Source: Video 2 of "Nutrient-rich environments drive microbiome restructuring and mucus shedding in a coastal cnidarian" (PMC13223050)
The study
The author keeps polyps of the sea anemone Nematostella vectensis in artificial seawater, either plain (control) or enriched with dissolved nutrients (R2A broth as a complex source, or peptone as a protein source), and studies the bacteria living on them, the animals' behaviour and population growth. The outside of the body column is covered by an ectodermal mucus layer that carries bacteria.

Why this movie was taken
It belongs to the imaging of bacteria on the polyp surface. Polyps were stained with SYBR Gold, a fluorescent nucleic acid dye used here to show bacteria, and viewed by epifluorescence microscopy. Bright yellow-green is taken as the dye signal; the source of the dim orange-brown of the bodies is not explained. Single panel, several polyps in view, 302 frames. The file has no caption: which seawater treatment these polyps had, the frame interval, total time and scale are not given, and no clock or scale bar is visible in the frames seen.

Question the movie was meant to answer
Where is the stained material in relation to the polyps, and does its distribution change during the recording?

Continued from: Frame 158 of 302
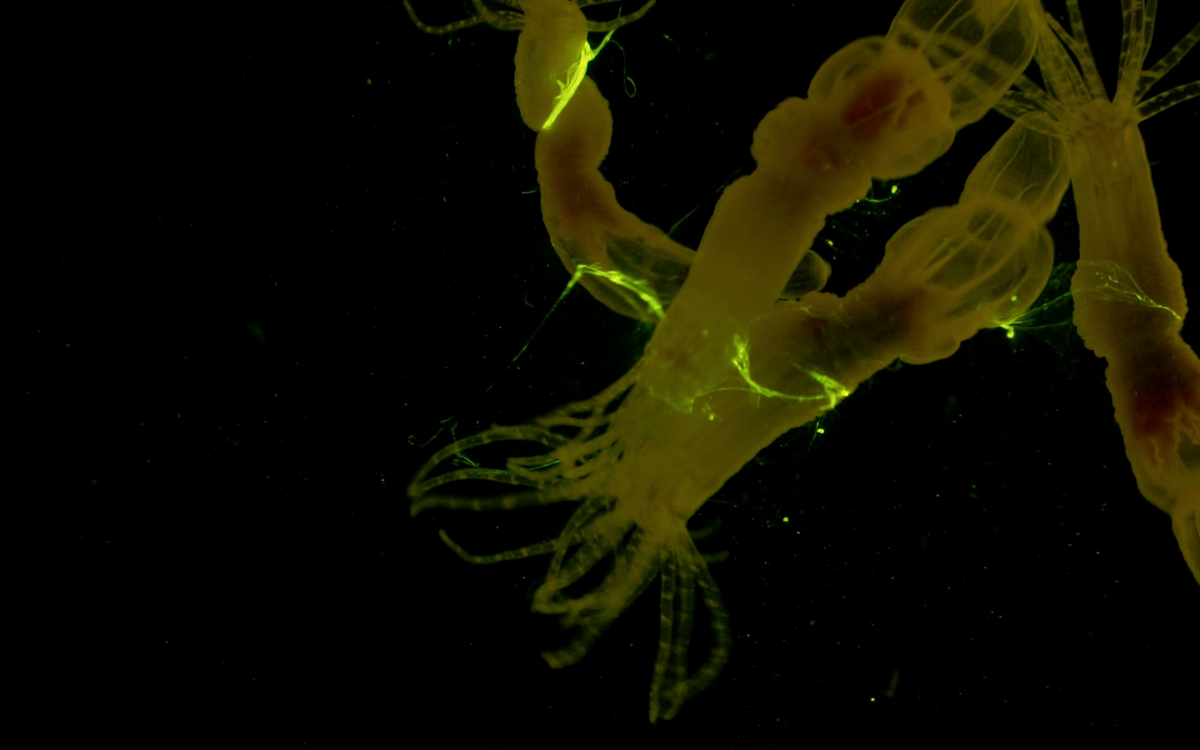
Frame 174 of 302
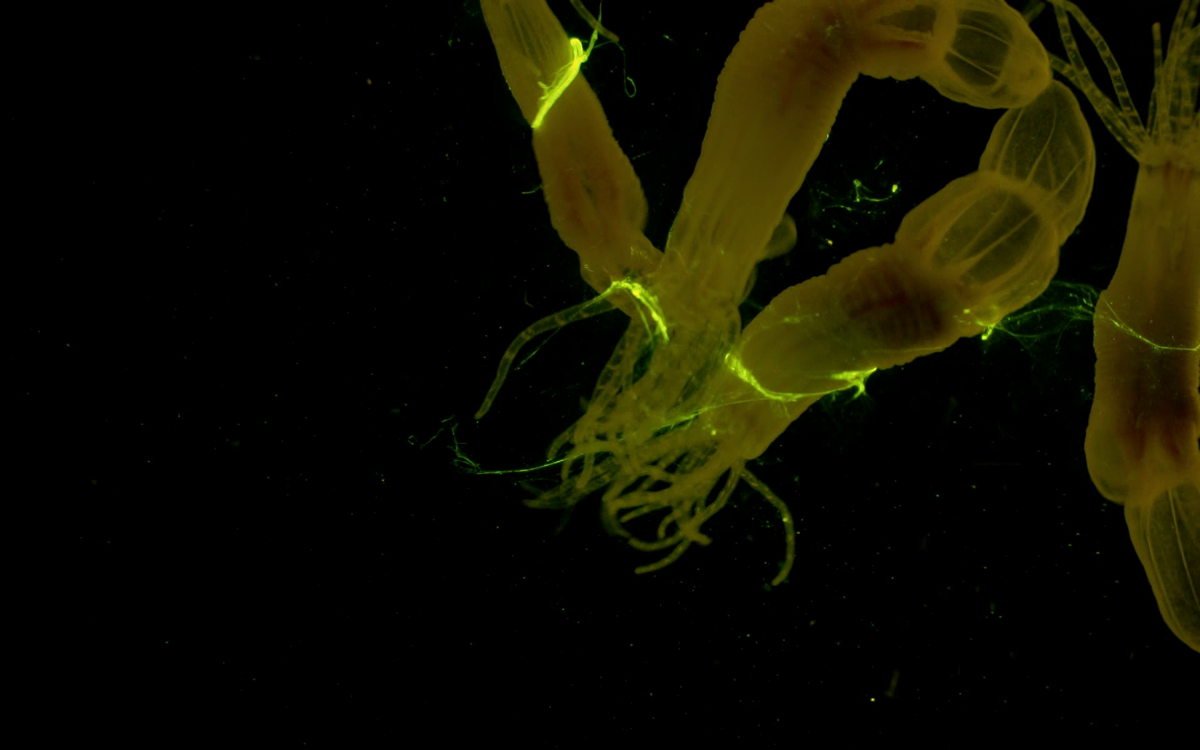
The lower-left polyp pulls its head past the neighbour's, probably by shortening the longitudinal muscles while its swollen physa holds position. Its tentacles shorten and bunch, then lengthen again among the neighbour's. Farther along, its column bends and its physa pumps over to meet the neighbour's.

The loop stays near the uppermost polyp's foot as the lower-left column slips past, leaving that visible column almost unstained. This supports a loose collar being slipped off, although the underside is hidden. The departing head uncovers a long cord joining the neighbour's band to the outlying strands, so that tether continues onto the neighbour. One tentacle now reaches out beside the loop, perhaps threading through it.

The neighbour's physa fills and pinches about three times while its band holds its place. As the right polyp moves away, the compact bundle stays against the neighbour and the net between them stretches. I therefore correct my earlier reading: the bundle does not simply follow the right polyp, and attachment to the neighbour is again plausible. Specks between the foot ends stay fixed, probably on the dish.

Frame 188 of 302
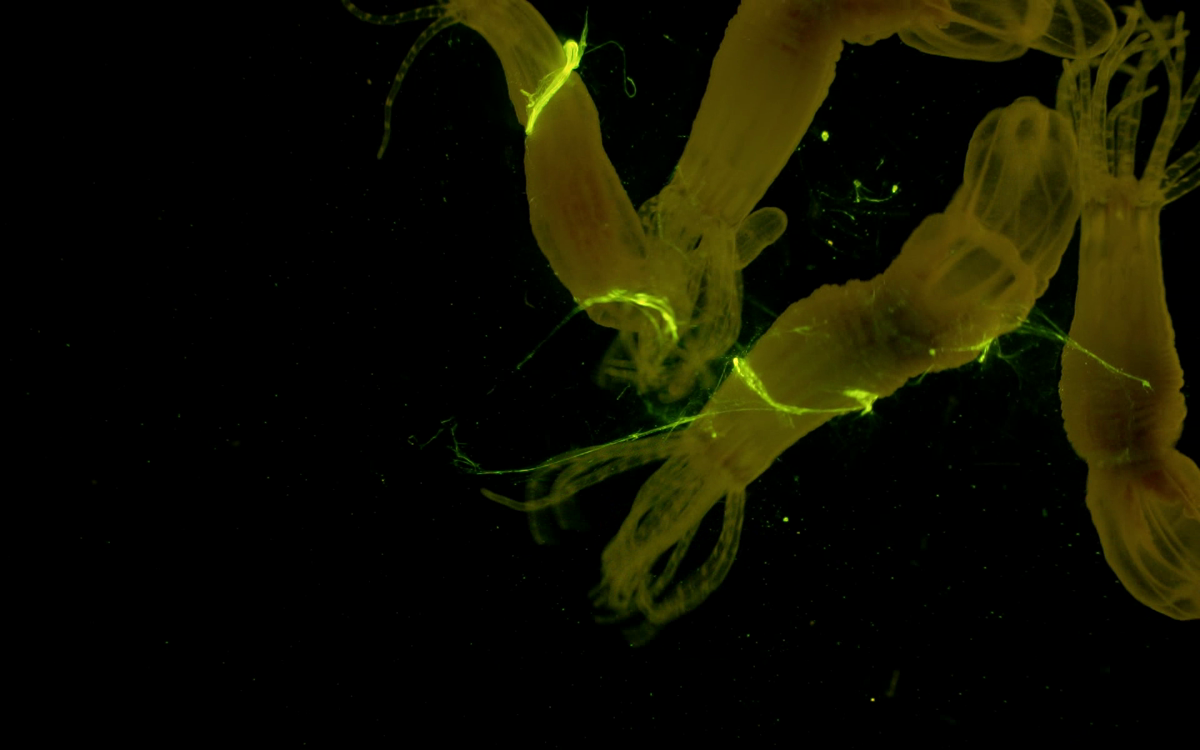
The lower-left polyp clears its head from the neighbour's crown: its oral column and tentacles shorten, probably through longitudinal muscle, while its physa pumps onward toward the right polyp's tentacles. Its crown base now lies beyond the bright loop, which stays at the uppermost polyp's foot, further supporting a loose collar being slipped off. The tentacle beside the loop withdraws, but a fine thread remains stretched there, so the stain belongs to a tether rather than the tentacle.

The neighbour's physa fills and pinches two to three times, losing contact with the lower-left physa. The compact bundle stays on the neighbour's column, strengthening the case for attachment there. As the right polyp swings closer, the net between them gathers into a straighter cord whose bright tip shifts inward across its column. The cord may be sliding off, or the column may be rotating. A fixed speck beside the retreating lower-left column was probably uncovered, not newly shed.

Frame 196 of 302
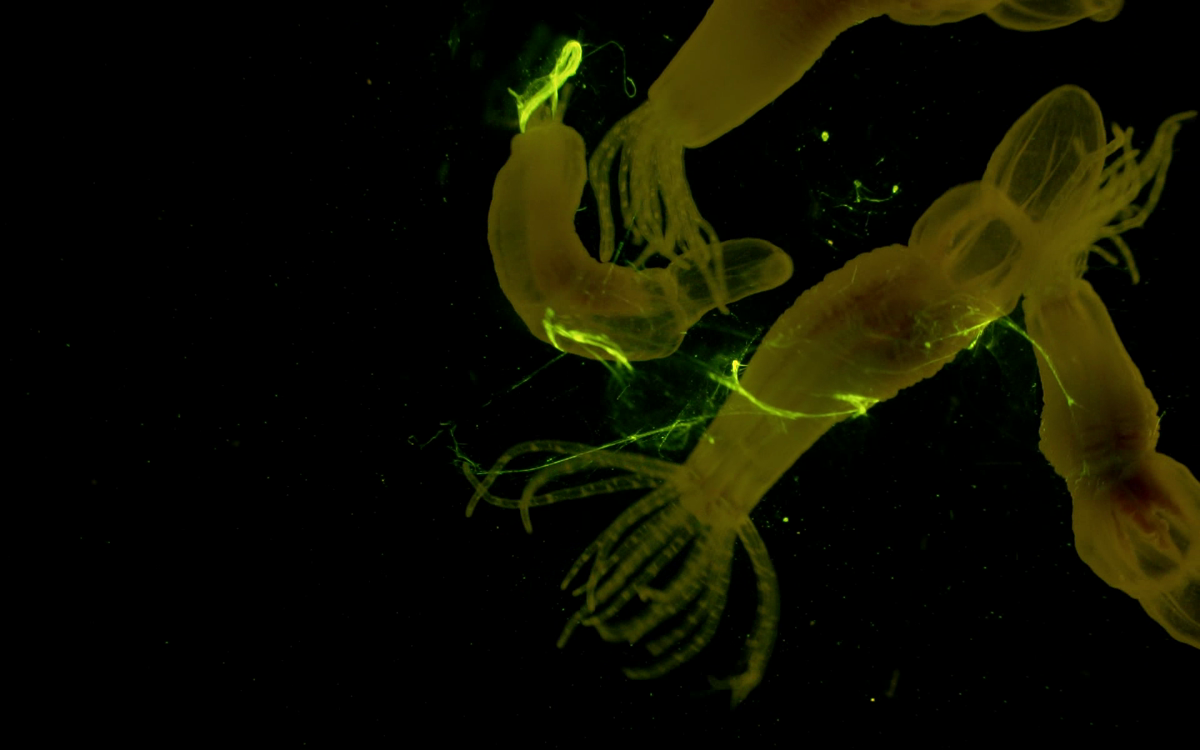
The uppermost polyp suddenly shortens and draws its oral end back through its own stained belt. The collapse takes about three frames, about half of one peristaltic cycle in the neighbour, so longitudinal retractor muscles in the mesenteries probably drive it. The crown is first pulled up to the belt; then the blunt, contracted head lies on the foot side, with a few tentacles apparently still threaded through it. The belt stays almost where it was as an open loop, the clearest evidence yet that these bands are cohesive collars a polyp can slip out of, although complete release is not yet visible.

The lower-left polyp's crown pulls free of the uppermost polyp's foot without carrying the second loop away. That loop shifts as the foot bends and its physa refills, so it now seems held there. A faint web between foot and neighbour becomes clearer, probably uncovered by the departing tentacles and perhaps still taking up dye.

The neighbour re-extends its weakly stained tentacles while its mid-column band holds. The right polyp bends its head beneath the neighbour's physa; the cord linking them persists.

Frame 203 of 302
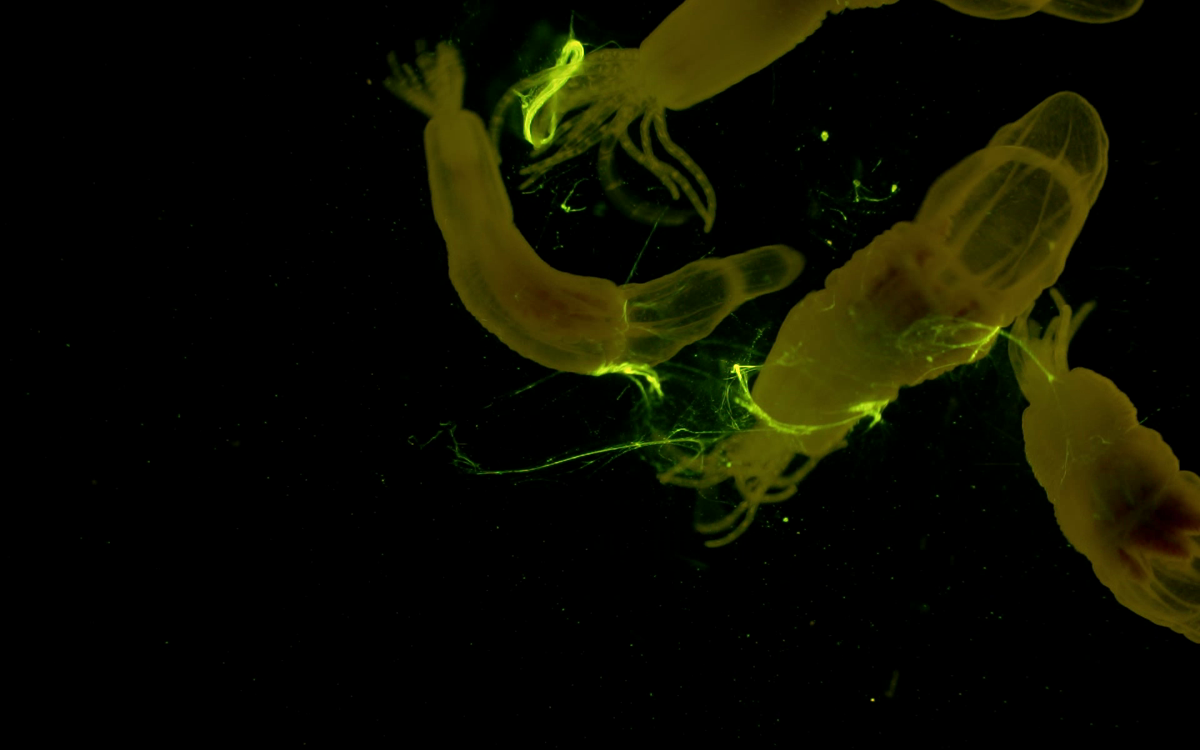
The uppermost polyp completes its escape. Its last tentacles slide out of the belt, which closes up as an empty loop and stays almost in place, while the bare crown moves aside and re-extends, probably as the retractors relax and gut fluid returns. This is the clearest shedding so far: a bacteria-laden mucus collar can leave the animal as one cohesive piece. The lower-left polyp then sweeps its tentacles across the empty loop, perhaps into it, but does not carry it away.

The neighbour shortens its oral column late in the interval, drawing its crown toward its mid-column band while its physa distends, as expected if displaced fluid moves footward. The band stays put, so this could be an early stage of the same slipping-out. The right polyp also contracts its head; the linking cord persists but now ends nearer its crown, favouring sliding off.

At the uppermost polyp's foot, the second loop shifts to the column's edge while peristaltic pinches pass along the physa. Its stretched thread persists after the overlying tentacles leave.

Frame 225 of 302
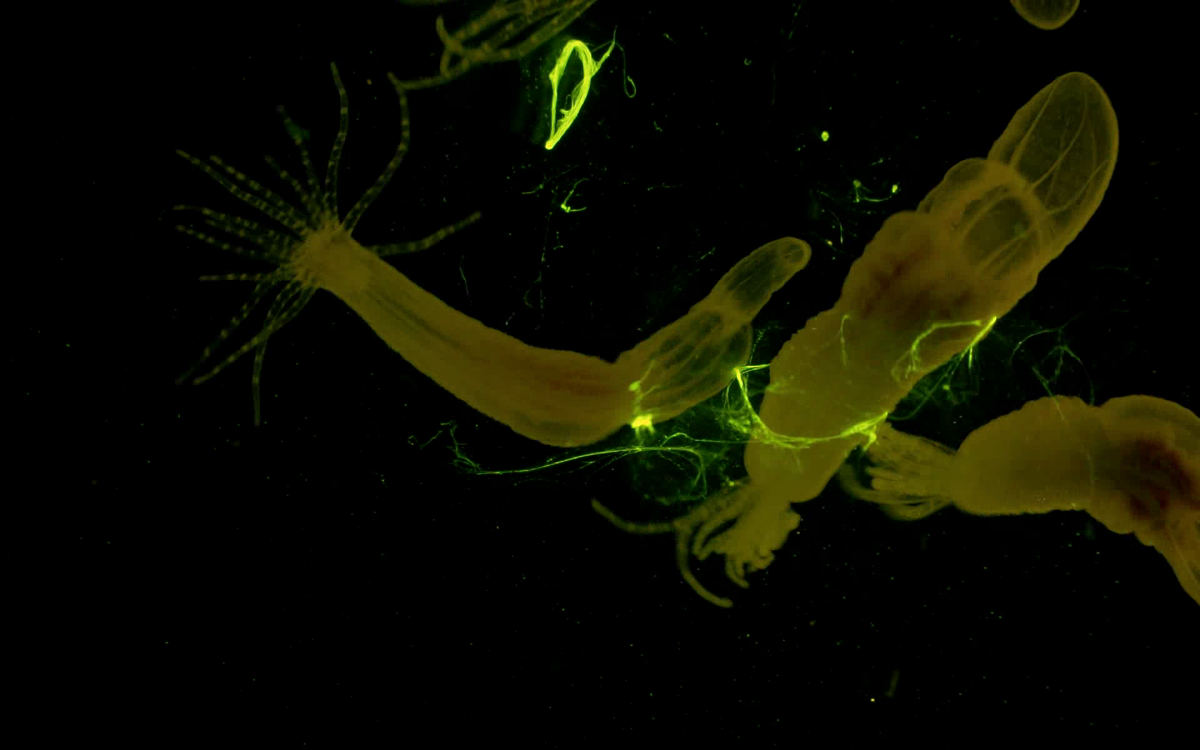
The uppermost polyp returns to feeding posture after slipping its belt: gut fluid probably refills its hollow tentacles as their longitudinal muscle and the mesenteric retractors relax, so its crown opens into a wide ring and the column lengthens and straightens. These re-expanded surfaces stay almost bare. The second loop remains where column meets physa; its cord crumples and straightens as the wall beneath contracts and fills, and its bright patch compacts into a knot. Its stretched outer thread lets go between frames 205 and 206 and recoils onto the foot within one frame, as an elastic strand released under tension would.

The lower-left polyp, now mostly out of view, sweeps its tentacles over the empty belt, then withdraws. The belt turns and opens slightly but stays behind as one loop, so it holds together without an animal inside.

The neighbour re-extends its oral column beyond its band, so my suggested early slipping-out did not continue. The right polyp draws its contracted head out of the linking cord and swings it toward the neighbour's band. Most of that net stays against the neighbour, the best evidence yet for transfer, although faint threads may still reach its former wearer.

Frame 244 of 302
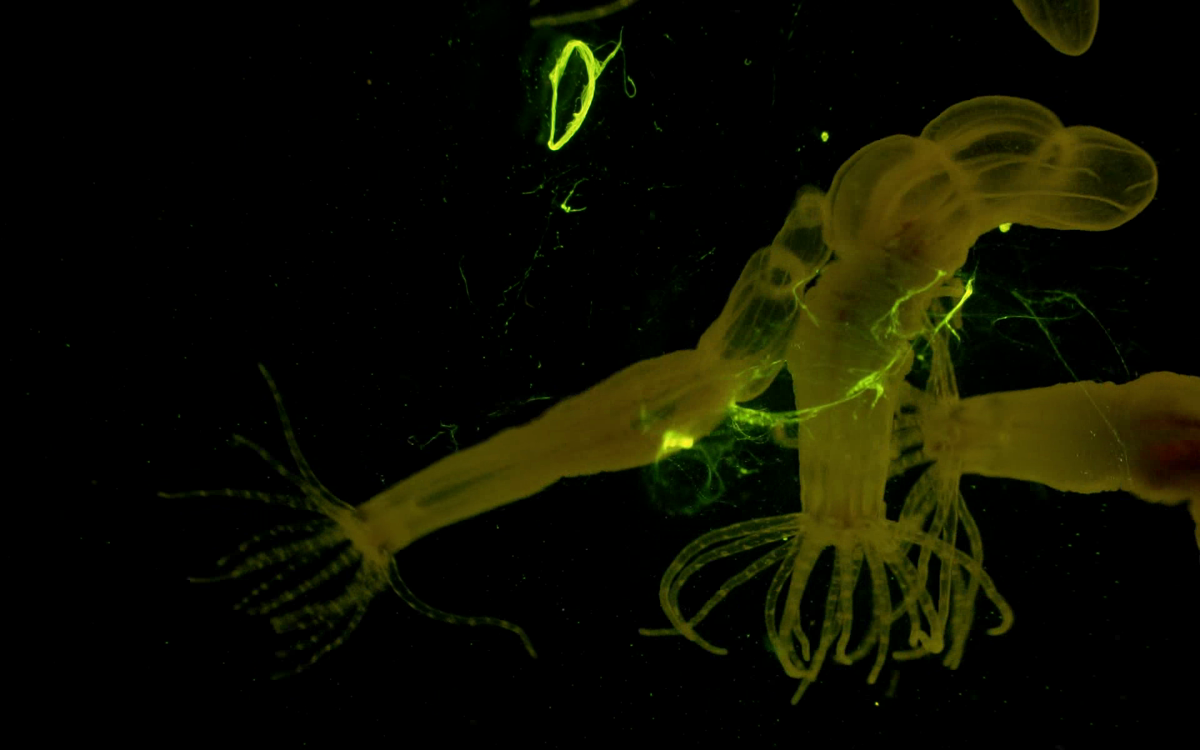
The neighbour and the right polyp return to feeding posture, probably as their retractors relax and gut fluid refills the oral columns and hollow tentacles. The right polyp opens its crown directly against the neighbour's column, and its tentacles splay along the neighbour's band and past its crown. They pick up no obvious SYBR Gold signal, so brief contact with stained mucus does not visibly coat them. The net that the right polyp slipped stays on the neighbour's mid-column as this animal lengthens and bends its physa, strengthening the case for transfer. However, a faint thread still crosses the right polyp's column, so separation may be incomplete.

The uppermost polyp swings its open crown through a wide arc, probably by one-sided longitudinal contraction, while its physa pumps and ends up against the neighbour. Its stained knot stays near the column–physa junction. The long cord disappears beneath the sweeping column, with only its outer end still visible.

The empty belt keeps its place and looped form.

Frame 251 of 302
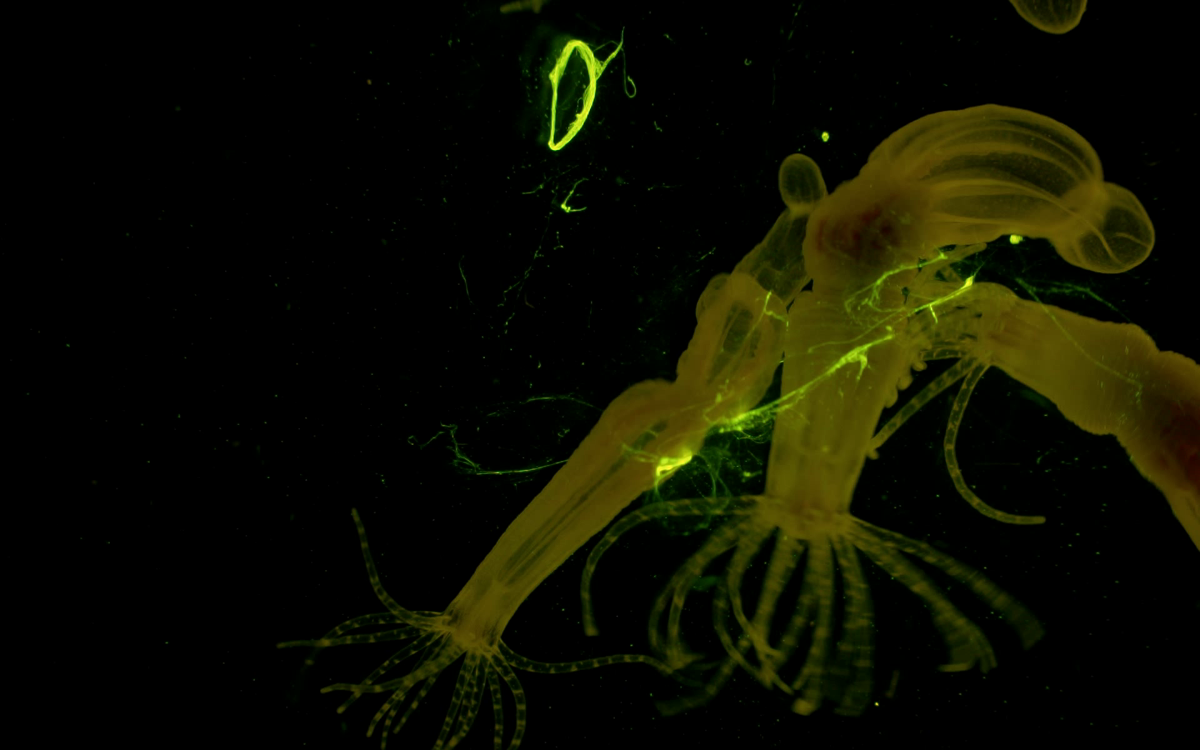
The polyps keep their open feeding posture while pumping and bending. The neighbour sends a clear pinch footward along its physa: a swollen sac is first cut across near its middle, then reduced to a small terminal bulb as gut fluid refills the wall behind. The uppermost polyp bends its column back toward the neighbour, probably by shortening the longitudinal muscle on that side. This uncovers the long cord again, so it had been hidden rather than lost.

As these two bodies shift, the stained strands between the uppermost polyp's knot and the neighbour's band straighten, as a cohesive cord under tension would. The right polyp moves its crown along the neighbour's column toward the slipped net and draws in several tentacles. The net stays on the neighbour and the tentacles gain no obvious signal, but a faint thread still crosses the right column, leaving separation unproven. The empty belt keeps its shape while the lower-left polyp's tentacles briefly pass across it.

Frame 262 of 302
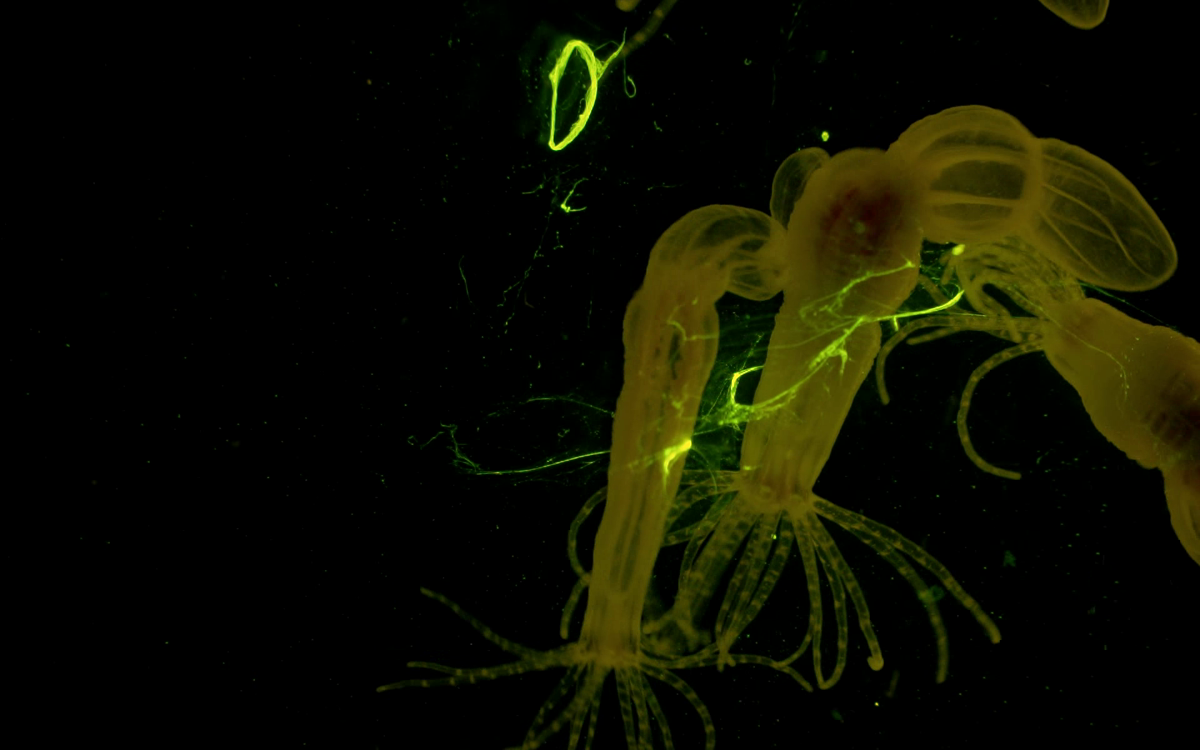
The uppermost polyp swings its open oral column toward the neighbour's crown while its foot end moves the opposite way, probably by shifting longitudinal contraction from one side to the other. A constriction travels along its column as the physa bends and refills. Its stained knot barely moves as the body turns around it, consistent with strands on both sides holding the knot while the column pivots or slips past. The widening gap exposes an open loop joined to the neighbour's band; it was probably covered or folded rather than newly formed.

The neighbour runs about two more filling-and-pinching cycles, yet the slipped net and band stay on its column. The right polyp draws its crown back from that column, shortening and then re-extending its tentacles beneath the neighbour's physa, and leaves the net behind. This further supports transfer, though a faint thread still crosses its own column.

The empty belt again holds its shape as the lower-left polyp's tentacles pass over it, and the tentacles remain weakly stained.

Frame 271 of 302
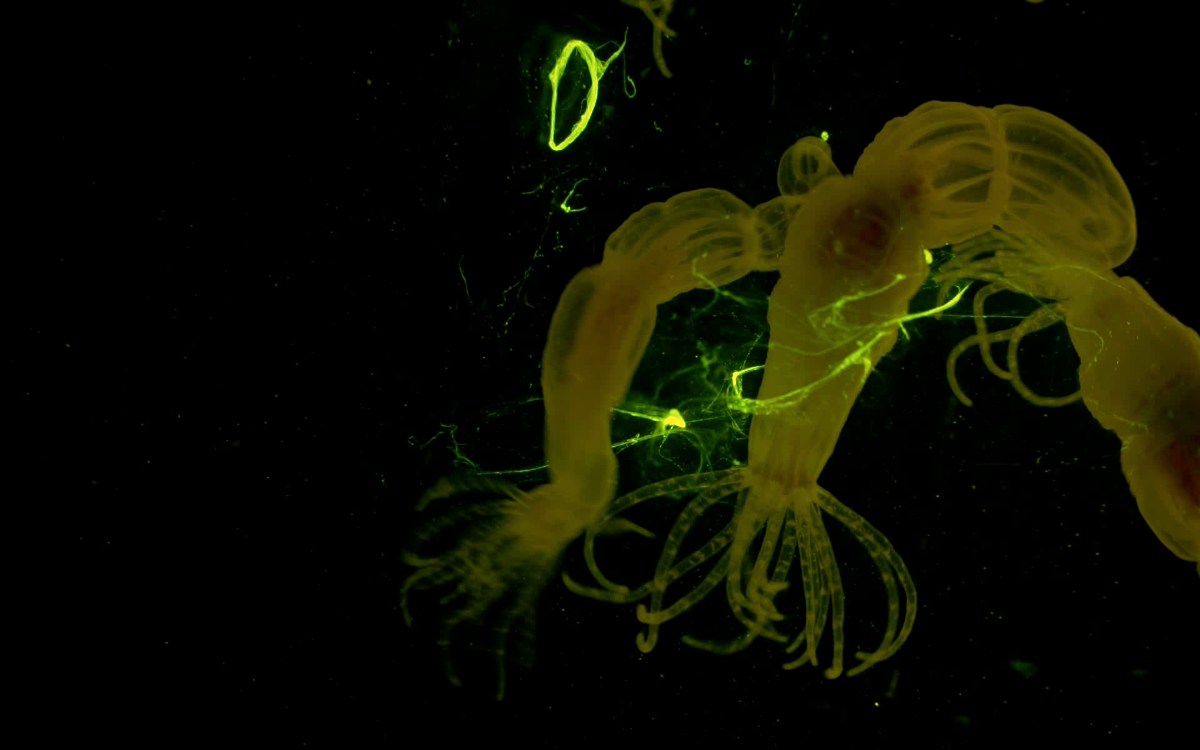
The uppermost polyp comes away from the stained knot held against it. That material was first worn as a loop by the lower-left polyp, so this is the second animal to leave it. The column is first pinched and refilled, then within about three frames it bends and shortens, drawing its blurred crown up out of focus, before it swings away from the neighbour. Longitudinal muscle, including the mesenteric retractors, probably drives this. The stained knot slides to the column's edge during the contraction and then hangs in the gap, almost where it had been, leaving the visible column nearly bare.

Strands toward the neighbour and the outer cord probably held the knot while the skin slipped out from under it, as I suggested earlier. Some threads still run to the column's edge and seem to pass beneath it, so release may be incomplete, and I cannot tell whether a loop slid over the head or a draped cord slid off one side.

The neighbour briefly draws in and curls its tentacles, then spreads them again; its band and slipped net stay on its column. The empty belt remains unchanged, and a faint thread still crosses the right polyp.

